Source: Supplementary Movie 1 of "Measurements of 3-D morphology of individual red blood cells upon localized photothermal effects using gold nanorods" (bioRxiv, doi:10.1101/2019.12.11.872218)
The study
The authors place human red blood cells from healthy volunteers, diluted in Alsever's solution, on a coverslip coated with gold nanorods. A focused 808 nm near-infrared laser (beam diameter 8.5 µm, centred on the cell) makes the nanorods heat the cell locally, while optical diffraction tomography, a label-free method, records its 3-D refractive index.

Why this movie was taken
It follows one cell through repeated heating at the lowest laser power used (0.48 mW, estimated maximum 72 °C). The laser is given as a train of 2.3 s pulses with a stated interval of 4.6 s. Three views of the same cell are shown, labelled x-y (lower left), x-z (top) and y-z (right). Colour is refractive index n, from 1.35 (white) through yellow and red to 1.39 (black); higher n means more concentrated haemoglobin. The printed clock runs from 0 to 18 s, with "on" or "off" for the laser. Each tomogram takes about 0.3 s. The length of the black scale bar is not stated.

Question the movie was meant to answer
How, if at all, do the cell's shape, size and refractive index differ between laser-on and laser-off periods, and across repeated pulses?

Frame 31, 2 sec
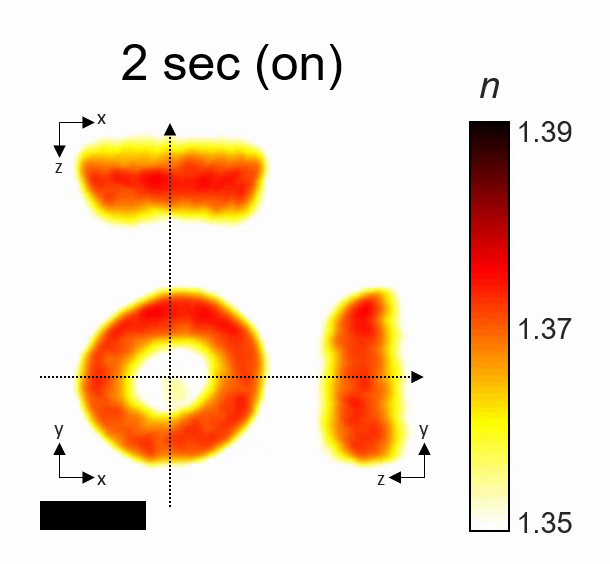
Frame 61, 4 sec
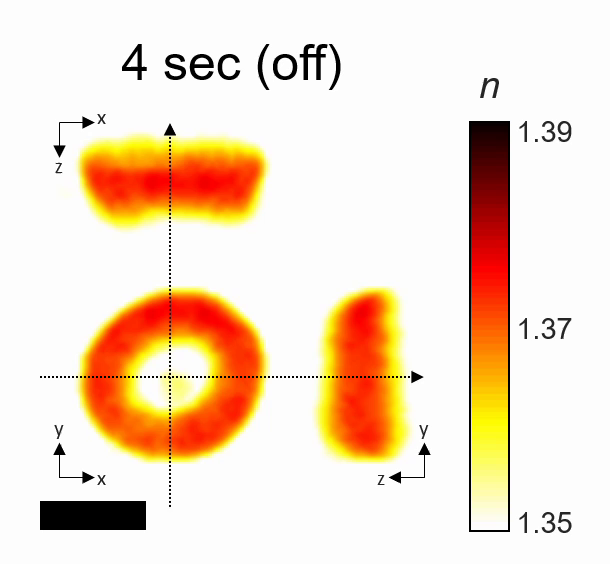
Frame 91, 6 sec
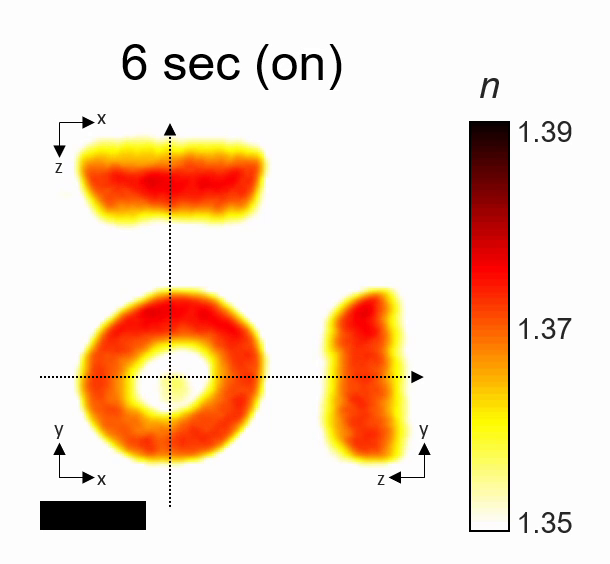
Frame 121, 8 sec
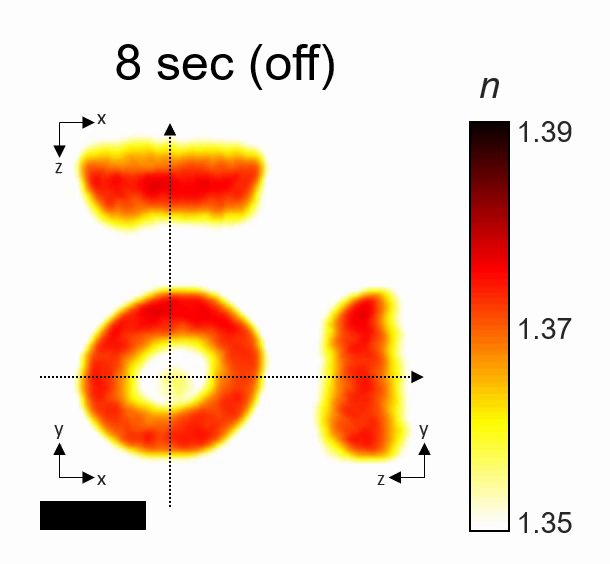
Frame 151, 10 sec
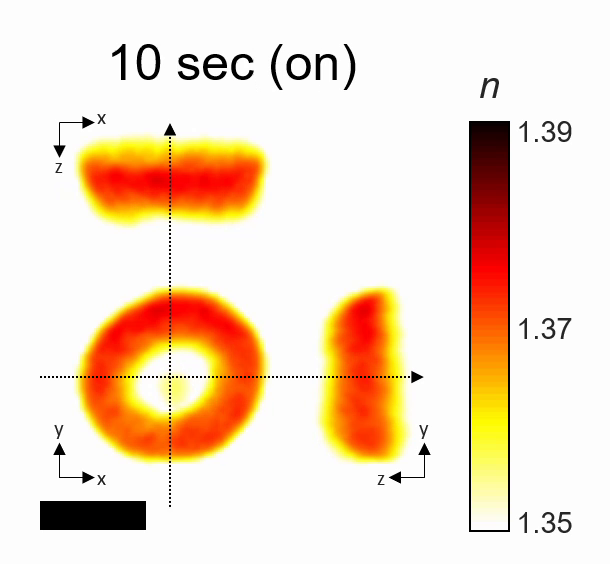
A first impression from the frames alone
The cell becomes polarised in refractive index over successive pulses, and the gain is no longer reversed by heating. Seen: the ring is nearly even at 0 s. From about 6 s the high-y arc grows denser, and by 16-18 s it is about 0.003 in n above rest, while the low-x, low-y rim stays paler than at rest. The fifth pulse lowers the low side again but leaves the high-y gain almost untouched, so cooling cannot explain it. The high-y end is also the thinner end of the cell in y-z, so the idea that a thin rim looks pale predicts the opposite ranking. Known: haemoglobin diffuses across a red cell in roughly seconds, so a free concentration gradient should fade between pulses. A leak of small ions should swell the cell rather than concentrate it. Citrate in Alsever's solution binds calcium, which makes calcium-triggered (Gardos) water loss less likely. Inference: candidates are repeated thermophoretic driving of haemoglobin, heat-altered or aggregated haemoglobin held on one side, local thickening of the high-y rim, or slow tilt and reconstruction drift. This is one cell and the change is small.

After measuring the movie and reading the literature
Heated red cell grows denser on one side
In one red blood cell (1 of the 2 cells that could be compared), five brief heat pulses were accompanied by a slight rise in refractive index along one side of the rim and an off-centre shift of the central dimple; the cause is untested, and one panel of the movie at 16 s is a copy of the panel at 0 s.

The controls that would settle the cause (unheated, fixed or nanorod-free cells, and full tomograms) are not available, so what follows describes one cell and leaves its mechanism untested.

A red cell on a nanorod-coated coverslip was warmed five times at the lowest laser power. The first reader saw one side of its rim gain refractive index while the opposite side stayed pale. The 300 frames contain ten tomograms.

After colour was converted to index and the outline aligned, the high-y rim had gained about 3.3e-3 by 16-18 s, always roughly toward high y. Shifting the image does not create this. In y-z the high-y half gained 12.8 +/- 1.9 % in summed index while the low-y half showed no trend. Sums and maxima over depth change, so a slice sliding out of focus is not enough.

Three corrections follow. The high-y side did not lose a response to heat; it scarcely had one, and the first pulse already dimmed only the low-x and low-y rim. The lasting paleness is confined to the SW sector and nearly recovers at 8 s, when polarity also partly relaxes. And the y-z panel at 16 s is the 0 s panel again (visible), which could be mistaken for full recovery.

As polarity rose, the dimple moved about 6 pixels toward low y (r = 0.97, though the two measures share contours), and the high-y half thickened about 3 %. I lean to off-centre remodelling of a cell that is also becoming more concentrated, at about 45 %. Index rose more than thickness, which counts against shape alone. Optical or reconstruction drift is close behind at about 35 %: the change is nearly a plane, the background is clipped, and my drift test is weak. A free haemoglobin gradient should fade within about a second at assumed diffusion constants, so thermophoresis is unlikely.

The build-up was absent in the one other comparable cell. Movie 2, at higher power, became denser all round and domed, with little lasting polarity in its off periods; its laser-on dips lay on another side. Movie 3 is a bursting cell.

The paper plots whole-cell concentration rising from first to fifth pulse at this power in 33 cells, and Fig. 2b shows an uneven rim after heating without comment. It does not measure polarity, and I found no such report in the open papers searched. What is firmest is the copied panel and, in this cell, the one-sided response to heat from the first pulse.

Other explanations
1. Slow optical or reconstruction drift (phase ramp, residual thermal lens, missing-cone and non-negativity effects): about 35 %. For: the change is close to a plane (3.0e-3 per cell radius in y), no unheated control, background below 1.35 clipped. Against, weakly: a synthetic 3e-3 plane moves the outline 1.5 px toward +y, yet outline shift and polarity correlate at only r = 0.28; real image drift adds noise to this test.
2. Haemoglobin gradient held by heat-altered or gelled haemoglobin: about 13 %. For: index rises more than thickness. Against: polarity partly relaxed at 8 s, and the more strongly heated cell gained more evenly. No mass-per-volume map.
3. Repeated thermophoresis of free haemoglobin: about 4 %. For assumed diffusion constants of 5-15 um2/s a gradient over 8 um fades in 0.4-1.3 s; at 1 um2/s it would last 6 s. On/off swing in polarity is small (+0.56 +/- 0.41e-3).
4. Tilt or slice selection: about 3 % alone. The y-z centroid line turns at most 1.6 deg, and depth sums and maxima change too; the upper-face slope does swing by about 2-4 deg during pulses.
5. Image shift, in-plane rotation or codec: excluded at this size.

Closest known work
Nearest, opened: the source preprint 10.1101/2019.12.11.872218. Same: heated cells, index tomograms, whole-cell concentration rise over pulses, one unevenly dense heated cell pictured in Fig. 2b. Left as new: a time course of within-cell asymmetry in one cell, the one-sided laser-on dip from the first pulse, and the copied panel. PMC13515181 (opened in passages; review of 38-41 C): heat-driven shape change, haemoglobin-membrane binding, heterogeneous viscosity; not single-cell polarity, and far cooler. PMC5585185 (opened in passages): haemoglobin diffusion is alike in red cells and solution; background only, and the diffusion constants I used are assumed, not taken from it. PMC4699194 and PMC5430658 (abstracts in search only): red cell index tomograms in ethanol or diabetes, no heating. Nine searches, limited to open papers in PubMed Central.

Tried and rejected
Panel duplication across all times in Movies 1 and 2: one copied panel (Movie 1, y-z at 16 s = 0 s), none in Movie 2. In-plane rotation, misregistration and codec noise: too small. Synthetic index plane as a drift control: outline shift does not follow polarity, but the test is weak. Matching x-y and y-z profiles along the dotted line: failed, residuals about 7e-3 at every time, so unused. Movie 2 dimple position late on: unreliable once the dimple fills. Total cell mass or volume: not recoverable from three sections. Thermophoresis as first choice: rejected on estimated relaxation time and small on/off swing.

